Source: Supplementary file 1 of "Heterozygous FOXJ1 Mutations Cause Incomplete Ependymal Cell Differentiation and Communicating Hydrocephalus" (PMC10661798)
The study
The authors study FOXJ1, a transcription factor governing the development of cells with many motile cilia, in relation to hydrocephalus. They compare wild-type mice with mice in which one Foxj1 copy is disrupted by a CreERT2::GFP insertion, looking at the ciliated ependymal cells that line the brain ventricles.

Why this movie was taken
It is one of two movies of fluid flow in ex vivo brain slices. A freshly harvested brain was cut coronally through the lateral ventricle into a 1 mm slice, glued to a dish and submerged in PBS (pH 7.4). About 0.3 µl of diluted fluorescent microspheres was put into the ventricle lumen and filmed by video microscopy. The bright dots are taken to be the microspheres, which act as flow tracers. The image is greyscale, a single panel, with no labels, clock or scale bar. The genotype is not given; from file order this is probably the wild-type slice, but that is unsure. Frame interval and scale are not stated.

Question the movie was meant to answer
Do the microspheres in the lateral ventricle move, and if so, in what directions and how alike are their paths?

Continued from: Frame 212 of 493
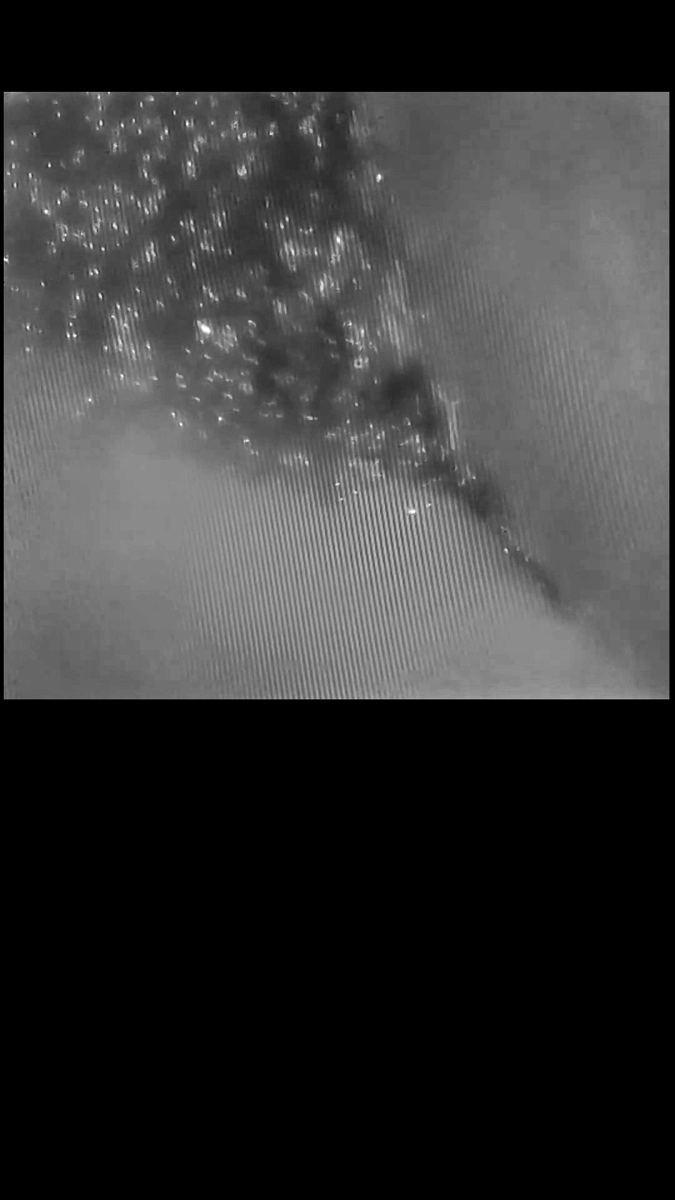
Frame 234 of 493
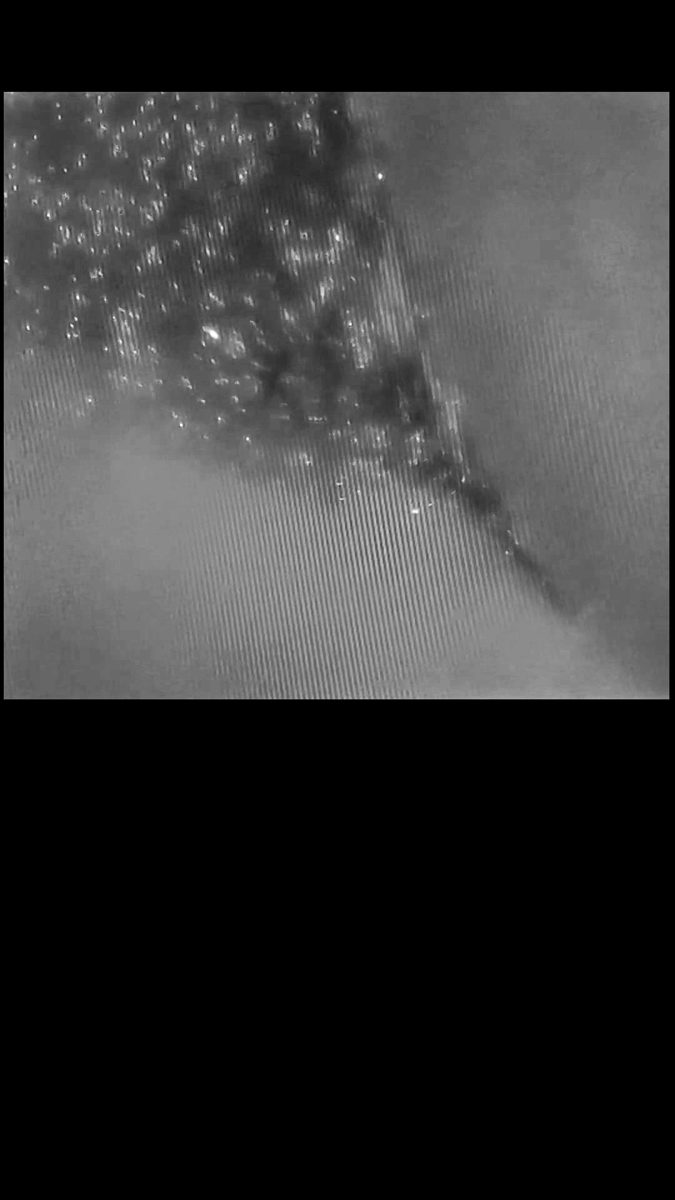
The ventricular fluid keeps its opposing flow. The previous update finishes by frame 214, then the pattern holds until about frame 232, and a new update reaches frame 234. The large lumen clump steps toward the slit with most of the matched mid-lumen beads. The compact clump beside the ependymal wall moves only slightly the other way, less than half its earlier steps. Beads at the slit mouth and in the slit seem to shift little, because the video has refreshed that region least, so their small steps do not show that the tissue is moving.

The wall just above the slit again changes most. As the earlier update completes, the blurred patches there shift outward by about twice a typical lumen step, and beads enter a gap that was nearly empty. This fits tracer swept out of the slit mouth by cilia-driven near-wall fluid, although no single bead can be followed there. Beads along the opposite wall move more slowly than the open lumen, so transport is uneven. Continued return flow fits a steady drive; convection remains possible.

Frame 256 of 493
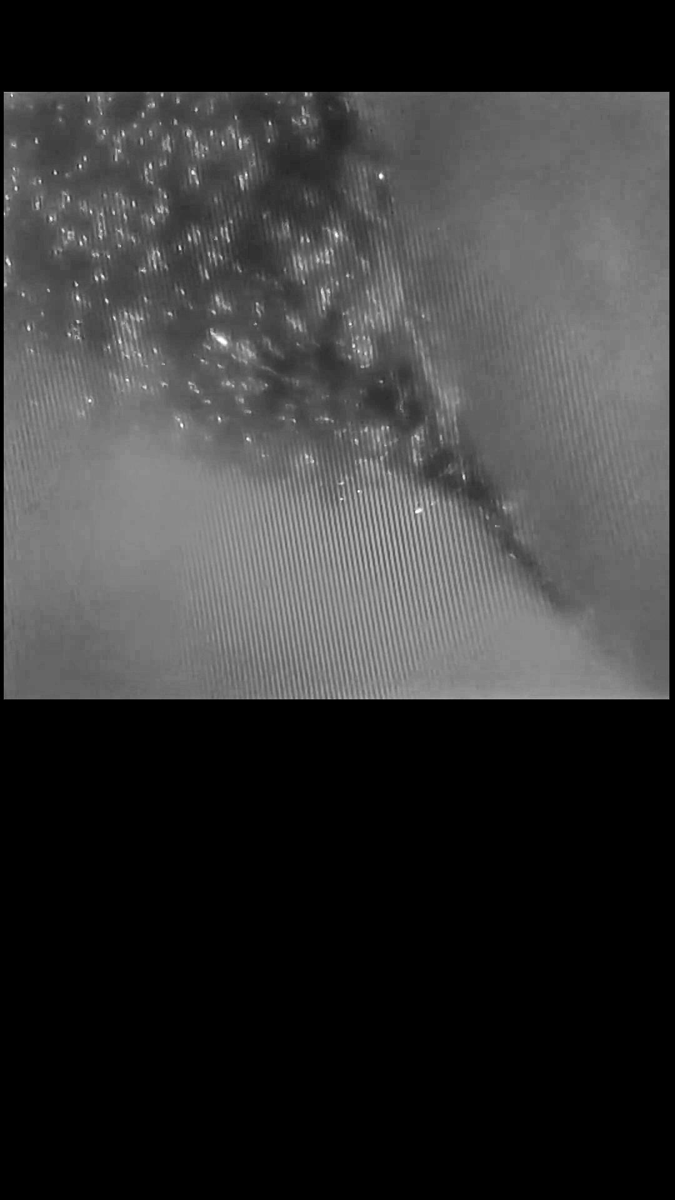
The fluid in the open lumen takes another step toward the slit, shared by nearly all the tracer that can be followed there. After the previous update finishes by frame 238, the pattern holds until about frame 255. By frame 256 the large clump has made one of its longest steps toward the slit, and more than nine in ten of the matched mid-lumen beads move the same way, including fainter ones just ahead of it. Return flow therefore carries a broad band of fluid rather than one clump. The drawn-out shape of the spots is frame blending.

Beads in the slit and at its mouth look nearly still because the video has hardly refreshed there, not because the tissue moved a little. The compact clump beside the ependymal wall barely moves. Blurred patches closer to that wall did shift outward as the earlier update completed, so outflow continues against the wall even where this clump no longer shows it. Beads along the opposite wall remain the slowest. The flow fits a steady drive from distant ciliary pumping; convection is not excluded.

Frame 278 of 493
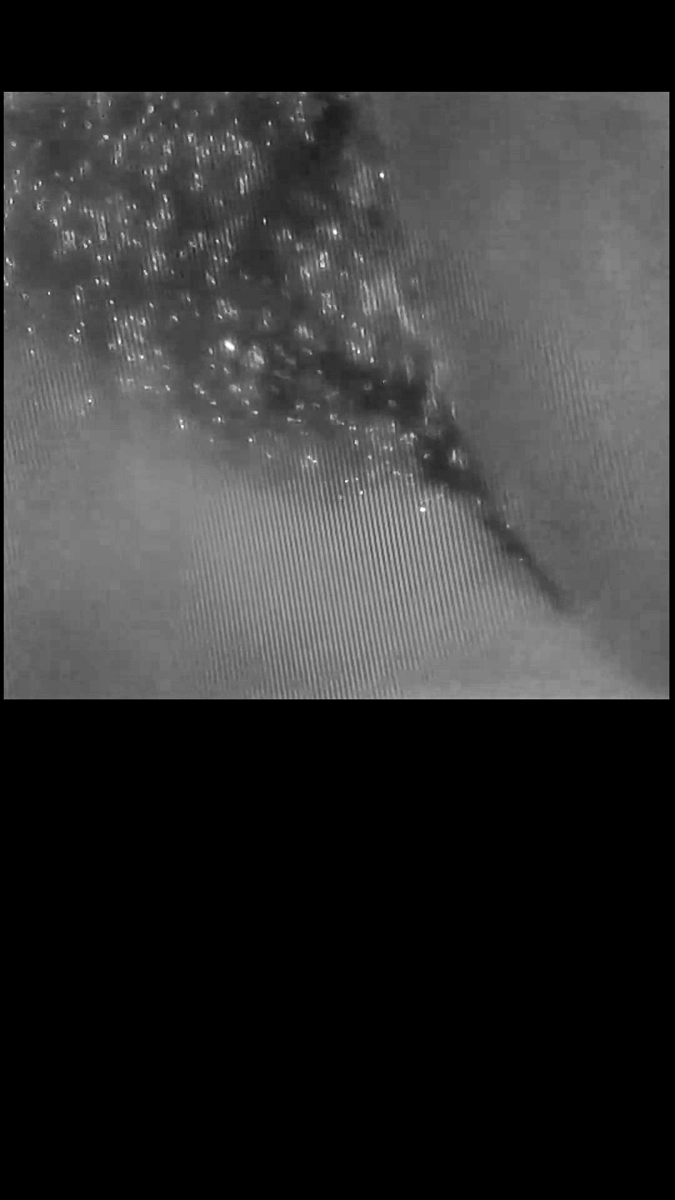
The ventricular fluid moves in two opposing streams in one complete update between frames 277 and 278. The end of the previous update shortens the large clump by frame 260, so its stretch was frame blending, and the pattern then holds. By frame 278 the clump, the fainter bead cluster just ahead of it and nearly all other matched mid-lumen beads have stepped toward the slit. The clump goes clearly farther than the bright bead at the slit mouth, which advances slowly along the margin of the opposite wall. This supports a shared stream rather than one drifting clump.

The blurred pattern against the ependymal wall shifts the other way, probably about three times as far as the lumen beads, although the match in this strip is only moderate. Ciliary beating on that wall would drive such an outflow, and convection could also couple the two streams. The compact clump farther from the wall moves only slightly outward. Beads along the opposite wall near the slit advance toward it more slowly than the open lumen.

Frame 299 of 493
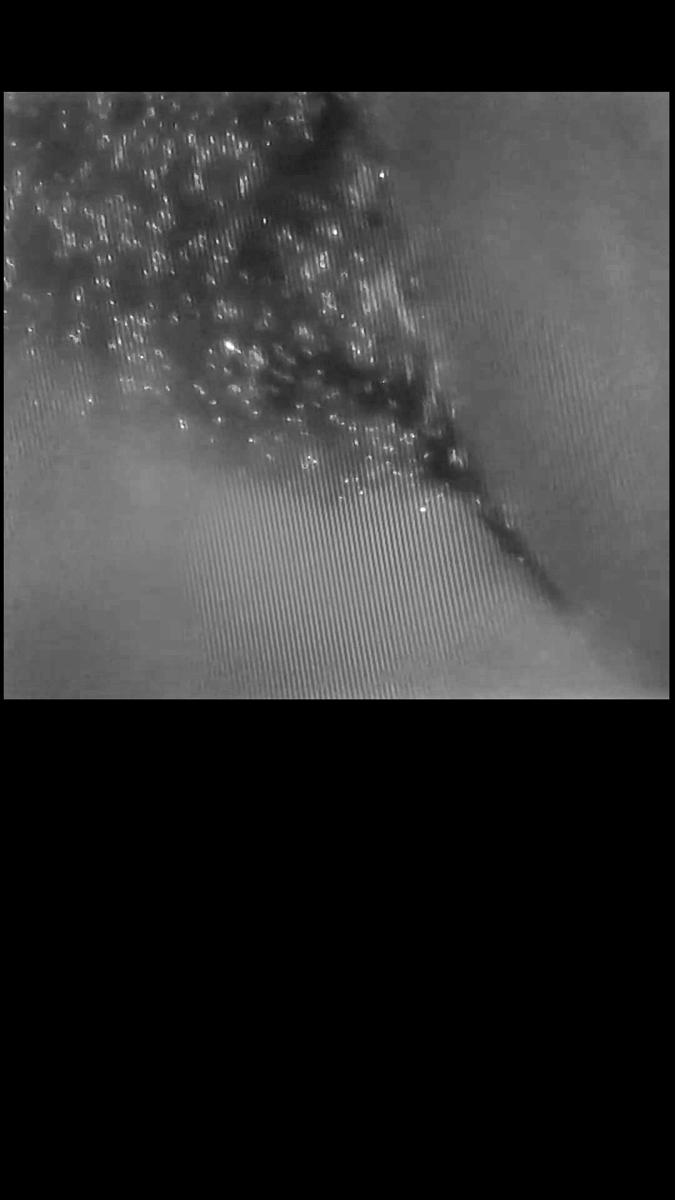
The ventricular fluid shows no new transport here. The bead pattern holds until about frame 298, and matched beads in the open lumen keep their places. By frame 299 the large lumen clump is drawn out slightly toward the slit and many fainter beads have softened, because a faint trace of the next image is mixed in over the lumen.

The stretch agrees with the clump's earlier path but is not a completed step. The compact clump beside the ependymal wall and the beads in the slit stay put, as at frames 103 and 190, because their part of the picture has hardly begun to refresh. Their stillness is therefore not evidence that cilia have slowed. Ciliary pumping and convection remain unseparated.

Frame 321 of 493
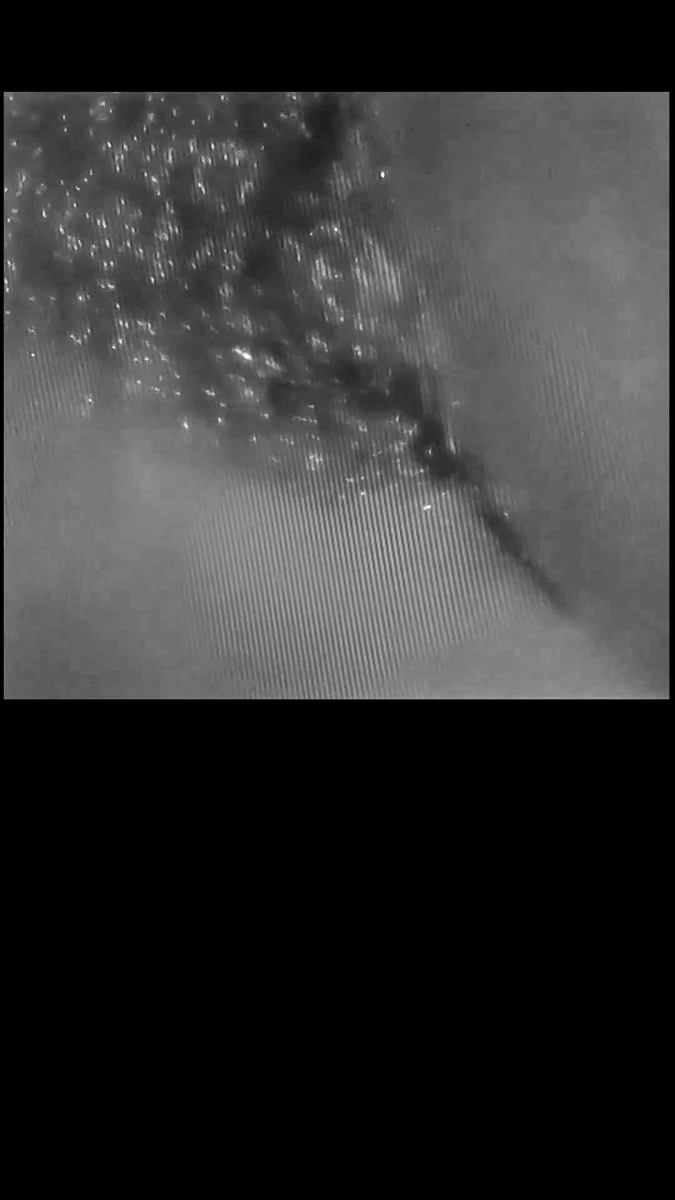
The fluid in the open lumen carries its tracers toward the slit together. Two updates occur, one at frame 300 and one reaching frame 321. In both, the large clump, the fainter cluster just ahead of it and a third cluster nearer the ependymal wall advance along similar lines, as do more than nine in ten of the matched mid-lumen beads. Beads at the slit mouth and along the opposite wall move in the same sense but more slowly. At frame 321 they look almost still only because the video has not yet refreshed there.

Beside the ependymal wall, blurred patches shift away from the slit in the first update, at least twice as far as the lumen beads move inward, which fits cilia-driven outflow even though single beads cannot be matched. The compact clump, farther from the wall, dims and moves barely at all. It may be leaving focus, or it may have drifted into the slow zone between the two streams. Return flow is better resolved than the outflow, and convection remains possible.

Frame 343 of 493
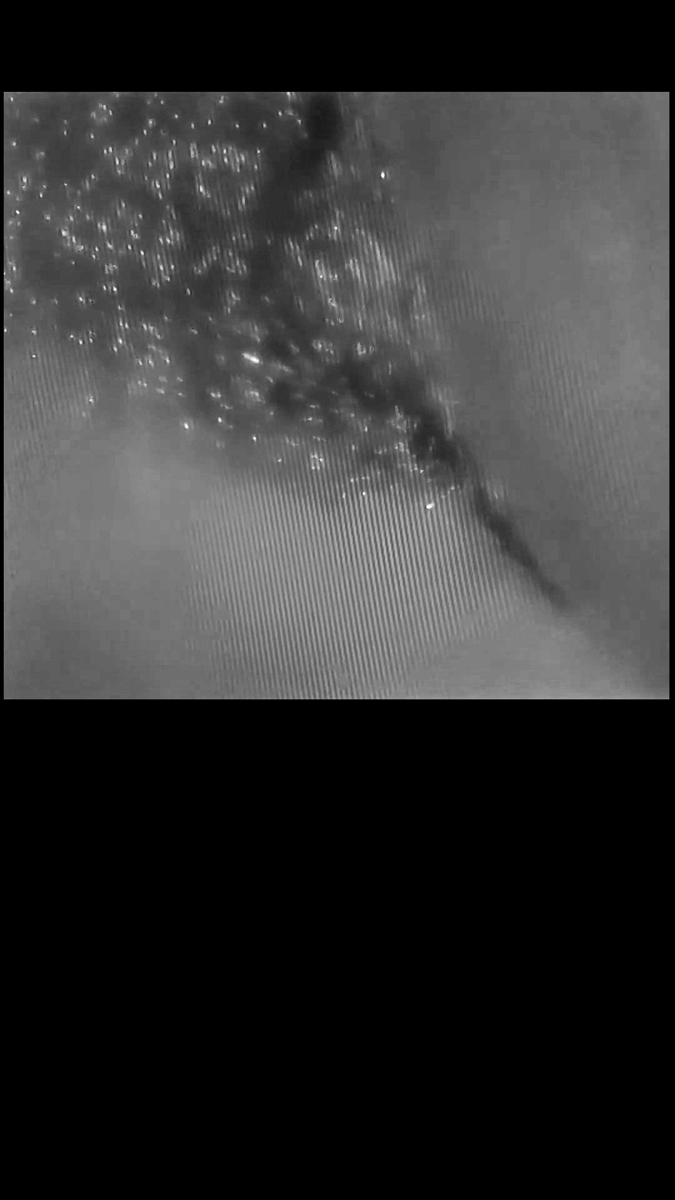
The fluid in the open lumen carries its tracers toward the slit again, while the fluid against the ependymal wall moves the other way. The previous update finishes by frame 325, leaving the blurred pattern at the wall about two lumen steps farther from the slit, and the pattern then holds until about frame 342. By frame 343 the large clump is drawn out toward the slit, and more than nine in ten of the matched mid-lumen beads advance with it. The bead at the slit mouth and those along the opposite wall seem to lag partly because the video has not finished refreshing near the slit.

Just above the slit, a blurred patch at the wall, distinct by frame 325, begins to appear farther from the slit at frame 343, in line with the shift just completed. The fluid nearest the ependyma therefore probably moves fastest, as expected if cilia drive it. Single beads in the patch cannot be matched, and the compact near-wall clump barely moves. Convection is not excluded.

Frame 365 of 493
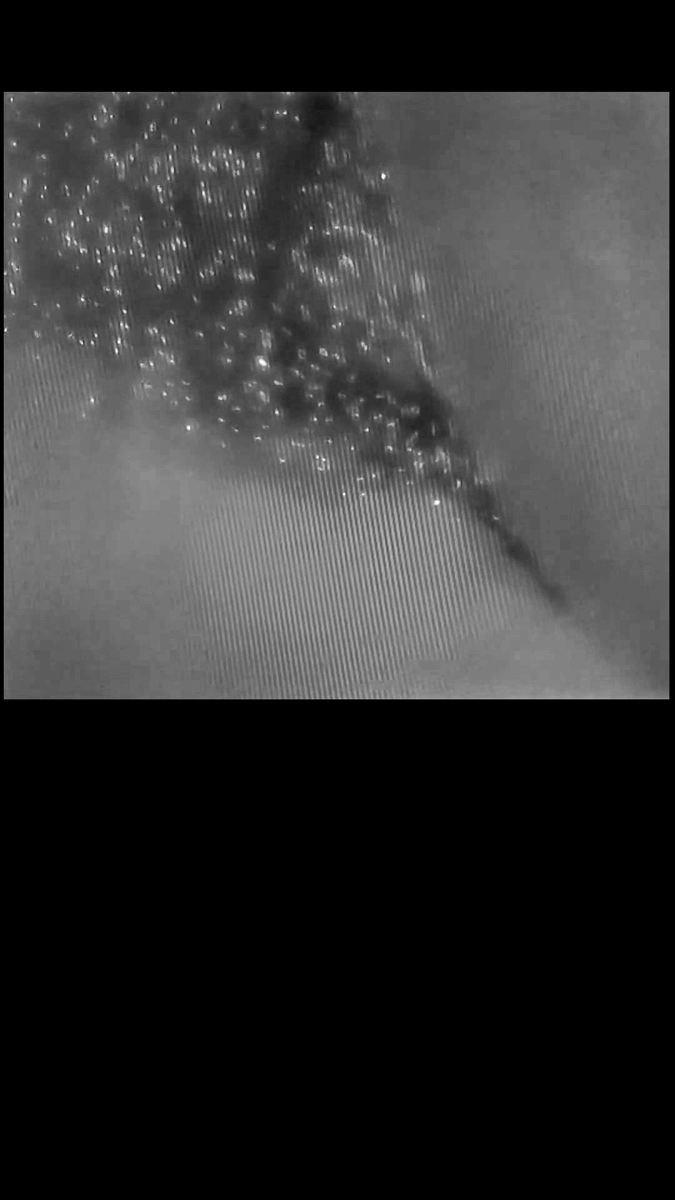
The ventricular fluid circulates through another update, this time shown complete in one frame, at frame 365, which makes the rearrangement look larger than before. The large lumen clump and nearly all matched mid-lumen beads step toward the slit by their usual distance. The blurred pattern against the ependymal wall shifts away from the slit three to four times as far. The bright bead at the slit mouth advances about half as far as the large clump. Spots stuck to the walls stay in place, so that bead is moving along the opposite wall rather than being carried by bending tissue.

Tracer now fills much of the dark gap above the slit, and a bead appears inside the slit, as the lumen stream delivers beads there. Beside the ependymal wall, blurred patches give way to an arc of beads. Beads on the arc's lumen side step away from the wall and others farther round step back toward the slit, so the arc probably marks fluid turning from near-wall outflow into lumen return. The compact clump is no longer clearly identifiable. The turn fits recirculation driven from the wall, but the cilia themselves remain untested.

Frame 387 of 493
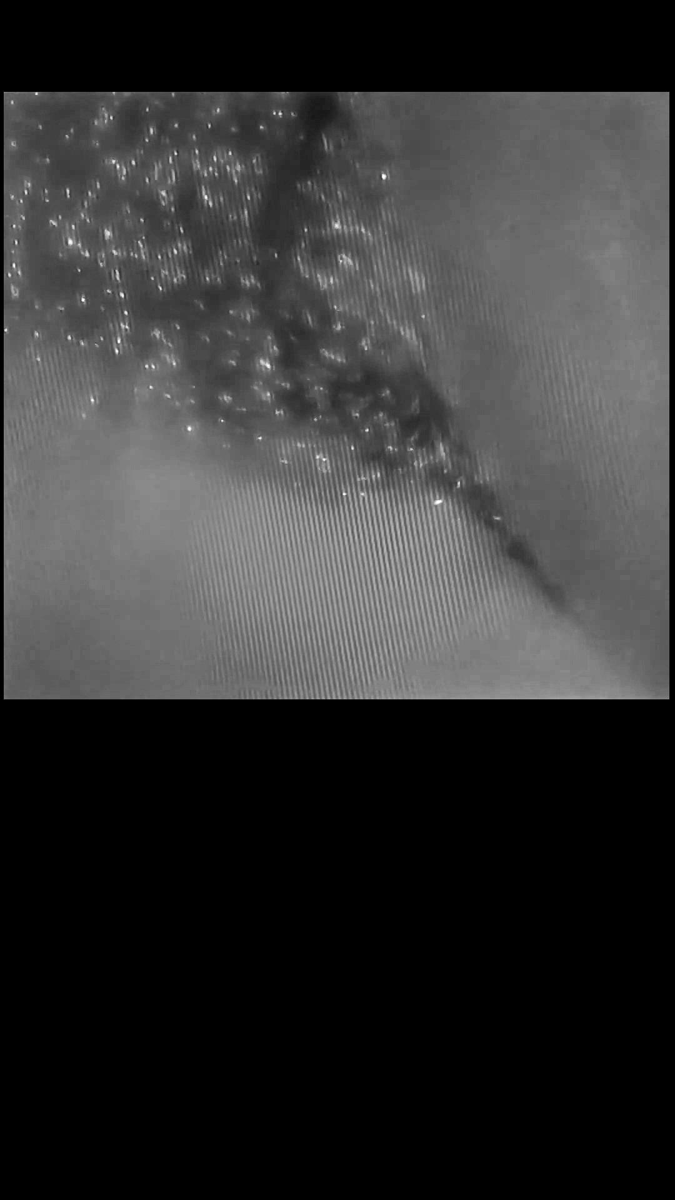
The ventricular fluid makes another step that is only partly drawn at frame 387, after a hold that ends at about frame 386. The large clump dims and spreads slightly toward the slit, while most of the matched mid-lumen beads advance the same way. The bead at the slit mouth seems to lag because the slit has hardly refreshed. Many beads between the clump and the slit are short, faint smears for the same reason, so neither speed nor direction can be read there.

The arc of beads beside the ependymal wall keeps its shape while beads along it begin to move: those nearest the wall shift outward and toward the lumen, those at its crest move away from the wall, and those on its far limb move back toward the slit. This favours fluid turning out of the near-wall stream into the return stream. A blurred patch nearer the slit also begins to shift away from it. Such a turn fits a stream driven along the ependyma, though it does not show that cilia drive it.

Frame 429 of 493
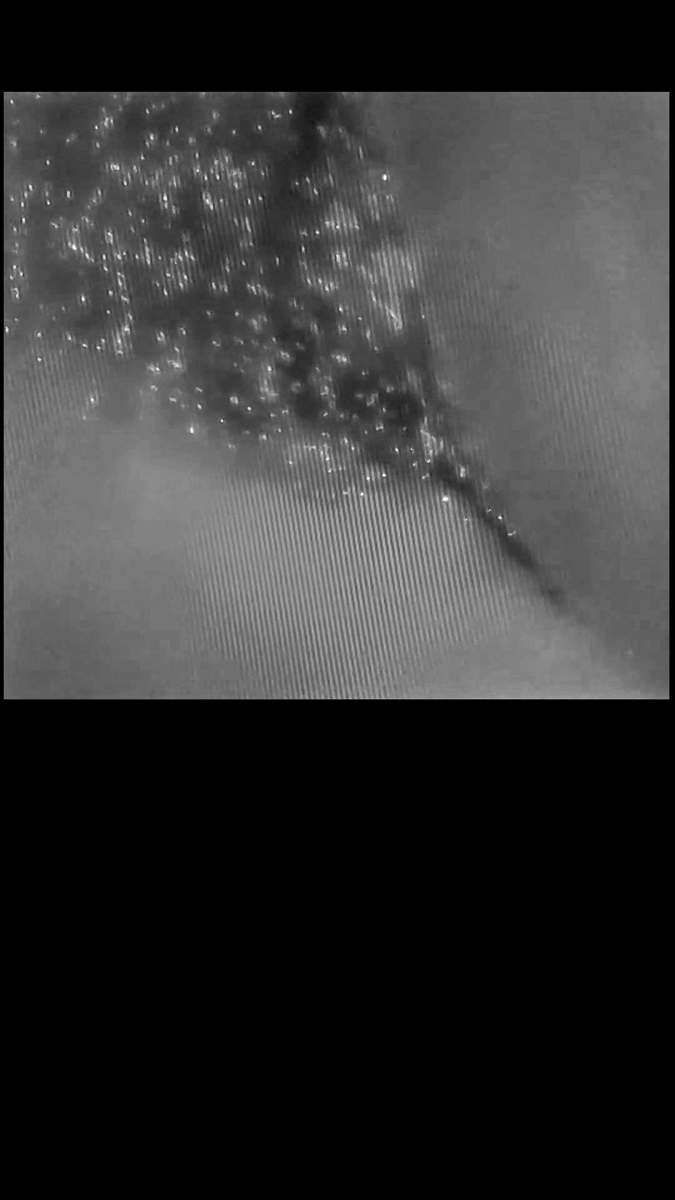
The fluid against the ependymal wall above the slit changes most, while the lumen keeps returning tracer toward the slit. Two updates occur, one finishing by about frame 390 and one at frame 409. In each, the blurred pattern beside that wall shifts away from the slit, more than three times as far as the lumen beads move inward. In the second, loose blurred beads give way to a compact patch whose lower edge lies farther from the slit, leaving a dark gap behind it and a denser blurred patch at the slit mouth. This resembles the pattern at frame 212 and fits tracer swept outward by ciliary beating, with new tracer following, although single beads cannot be matched. The arc of beads has blurred.

More than nine in ten of the matched mid-lumen beads still move toward the slit in both updates. The bead at the slit mouth advances too, while spots stuck to the wall scarcely move, so tissue bending is not needed. The large clump breaks into a dim smear, probably leaving focus or dispersing, and is no longer a useful tracer. Several beads now line the upper part of the slit. Cilia and convection remain unseparated, though outflow this close to a wall favours a wall drive.

